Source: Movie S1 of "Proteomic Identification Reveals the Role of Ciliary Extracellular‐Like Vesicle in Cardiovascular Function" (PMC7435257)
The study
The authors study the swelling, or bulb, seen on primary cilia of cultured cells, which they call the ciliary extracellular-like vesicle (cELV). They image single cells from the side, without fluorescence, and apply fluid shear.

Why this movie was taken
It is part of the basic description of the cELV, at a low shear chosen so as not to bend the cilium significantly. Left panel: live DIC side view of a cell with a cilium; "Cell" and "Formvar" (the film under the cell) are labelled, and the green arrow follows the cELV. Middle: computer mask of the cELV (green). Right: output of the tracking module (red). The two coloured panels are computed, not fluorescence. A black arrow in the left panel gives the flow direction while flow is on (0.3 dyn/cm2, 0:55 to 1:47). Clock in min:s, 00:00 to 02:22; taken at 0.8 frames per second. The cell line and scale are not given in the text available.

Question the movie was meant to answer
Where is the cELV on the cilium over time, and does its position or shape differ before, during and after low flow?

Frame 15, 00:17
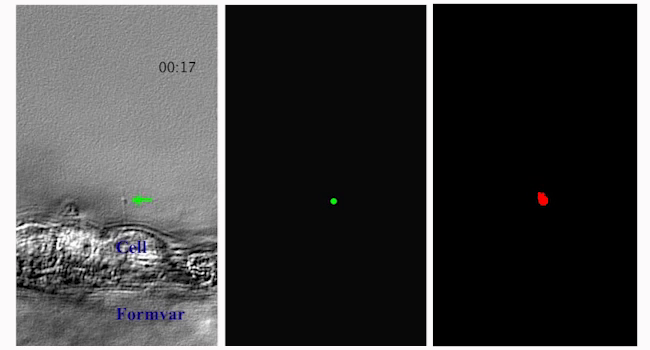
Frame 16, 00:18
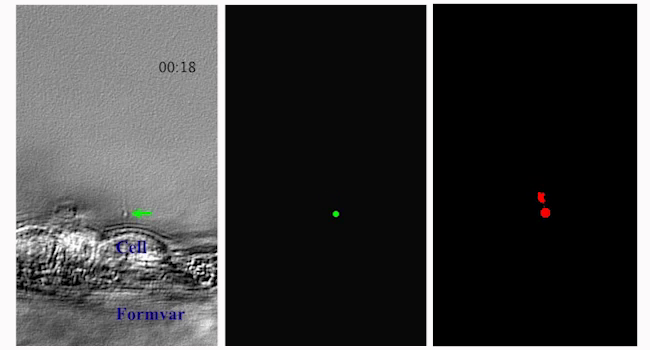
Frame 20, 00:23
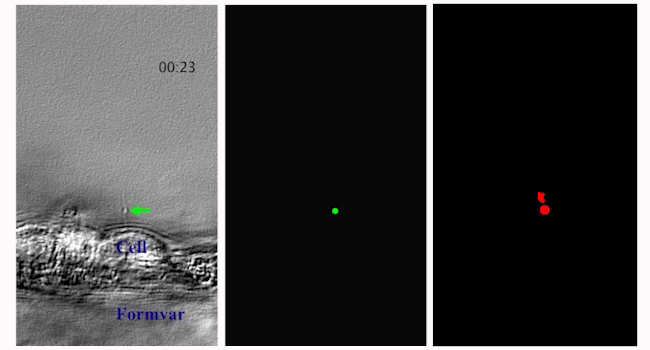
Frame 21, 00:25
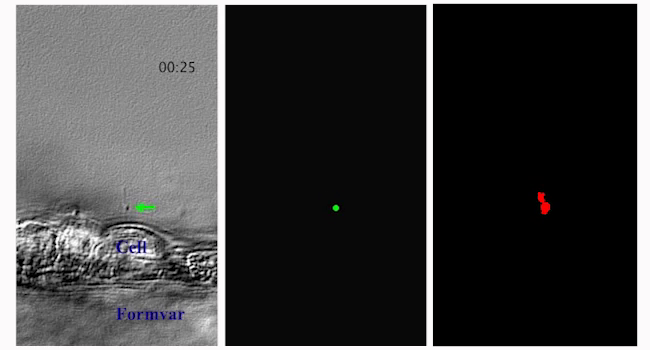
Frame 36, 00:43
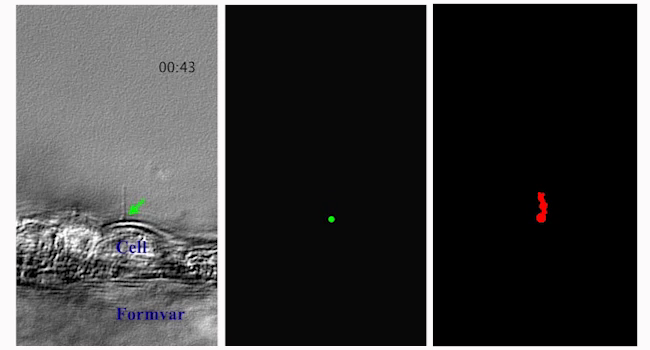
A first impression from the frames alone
The bulb moves by holds and sudden jumps in both directions. The frames show the bulb held for seconds to tens of seconds, then displaced by about one and a half to two and a half bulb diameters between successive images: baseward at 00:18 and about 00:41 without flow, tipward at 01:38 under flow. A slower climb occurs between about 01:15 and 01:20. The 00:41 step is cleanest because focus does not change across it. Intraflagellar transport is normally described as fairly continuous directed movement, so hold-and-slip of a membrane bulb would be less expected. Stored membrane tension released when a local attachment fails, fluid shifts inside the sheath, or brief motor engagement are guesses. At 0.8 frames per second the true speed during a jump is unknown.

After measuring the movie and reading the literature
Bulb on one cilium changes place in steps
In one cell, a small swelling on the primary cilium changed place abruptly three times, as the authors' own kymograph shows, but each step coincided with refocusing or with an unusually large shift of nearby floating debris, so a sudden slip by the bulb itself is not established.

The test that matters most came out against the claim. The first reader called the 00:41 step the cleanest because focus does not change. Yet a free particle beside the cell makes its two largest moves just then: 19 and 26 px, against 1.4 to 12.8 px at its other steps in frames 24-41. The other two jumps coincide with refocusing. So 0 of 3 jumps in this one cilium is free of a coincident disturbance. Missing time or a push from the medium could make a slow move look sudden.

What is seen is still real. A primary cilium carries a swelling, and 3 of 114 steps stand out: 12.7 px toward the base at 00:18, 9.9 px toward the base at 00:41, and 16.2 px toward the tip at 01:38, at 5 to 8 robust SDs. A tracker using the DIC picture alone finds the same steps, and they survive registration to the cell. Refocusing alone is not enough, since sixteen other shifts move the bulb by 4.6 px at most. Contrast leaves the old site, and no bulb was visible at the tip just before the tipward step. The basal position after 00:41 is the weakest, being faint against the cell edge, though a bulb later climbs out of it.

'Hold' is only partly right, as the bulb creeps tipward in the first images and climbs at about 0.3 um/s near 01:15 to 01:22, on a scale read from Fig. S1a. That is within motor-driven receptor speeds in mammalian cilia, but a matching speed does not identify a motor. Dividing each jump by one frame interval gives 2 to 3.3 um/s, valid only if no time is missing.

It did not repeat in 2 of 2 other movies: in S2 the bulb stays at the tip, and in sampled frames of S4 bulbs stay at one height or near the tip.

Fig. S1b already shows this stepped trace and Fig. S1c the two baseward speed peaks; the text says the bulb moves up and down and is not anchored. Supplements S1 to S3 gave no bulb kinetics in the passages read. The 2015 paper on movements of these swellings could not be read. Saltatory movement of ciliary receptors and flagellar beads is known.

Conclusion: real relocation in one cilium, already plotted by the authors; sudden slip, its speed and its cause are untested.

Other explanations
1) Missing time or a brief disturbance of the medium (about 50% for 33-34; also possible for the other two). For: debris takes its two largest steps at 32-33 and 33-34; refocusing marks the other two. Against: clock and stated frame rate agree; the cell image at 33-34 changes no more than baseline (7.6), which argues against a long gap or stage jolt; debris drifts erratically and changes shape.
2) Refocusing shows different swellings in turn (about 20% for 15-16 or 79-80). For: coincident focus shifts; other cilia in these movies carry two or three bulbs. Against: 16 other shifts give at most 4.6 px, and no leftover bulb is seen at either site; the shaft fades at frame 80 and is back at 81 with the bulb at the tip.
3) The bulb shrank or swung behind the shaft at 33-34 instead of reaching the base (about 15%). For: faint basal feature. Against: a feature appears beside the base in the same frame and a bulb later climbs from there.
4) External particle slipping on the cilium (10-15%). For: often on one side of the shaft, debris nearby. Against: stays with the shaft for 142 s and under flow; the paper's CD63 evidence comes from other cells.
5) Thermal diffusion plus tracking noise (<5%): steps of 5-8 robust SD.
6) True hold-and-slip from tension or motor release (about 10-12%): allowed, no direct evidence.

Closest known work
Nearest opened: PMC7435257, the source itself - same cilium, same stepped trace (Fig. S1b,c). Left as new: only the naming of steps and creep, and the finding that each step coincides with refocusing or a debris shift; no new biology.
PMC3736543 (opened, passages): single receptors in mammalian cilia move in a saltatory, mostly diffusive way with short directed runs; IFT is smooth. Same: intermittent bidirectional movement. Differs: molecules, not a visible swelling.
PMC3679542 (opened, passages): beads on Chlamydomonas flagella make short runs with reversals, binding and leaving IFT trains. Differs: external beads, motile flagella.
PMC4629161 (opened, passages): bulbs are part of the ciliary membrane; no motion analysis seen.
PMC9438925, PMC8077156 (opened, passages): no bulb motion analysis found.
PMC4503369 (Mohieldin 2015, 'Protein composition and movements of membrane swellings associated with primary cilia'): NOT readable, title only via; probably holds priority on bulb movement.

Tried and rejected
Rejected as sole cause: drift (registration changes the jumps by at most 2 px); refocusing (16 other shifts, at most 4.6 px); error in the authors' mask (DIC-only tracker gives the same steps).
Withdrawn from my first draft: that the 00:41 step is free of disturbance, and that the jumps exceed motor speed - the debris test came out against both. A first debris tracker was confounded by the cilium and arrow and was replaced by one excluding them; from frame 42 it loses the particle, so those values are not used.
Rejected: strict 'holds'; flow as the trigger (n = 1).
Could not test: speed within a jump, frame omission directly, the 2015 paper.

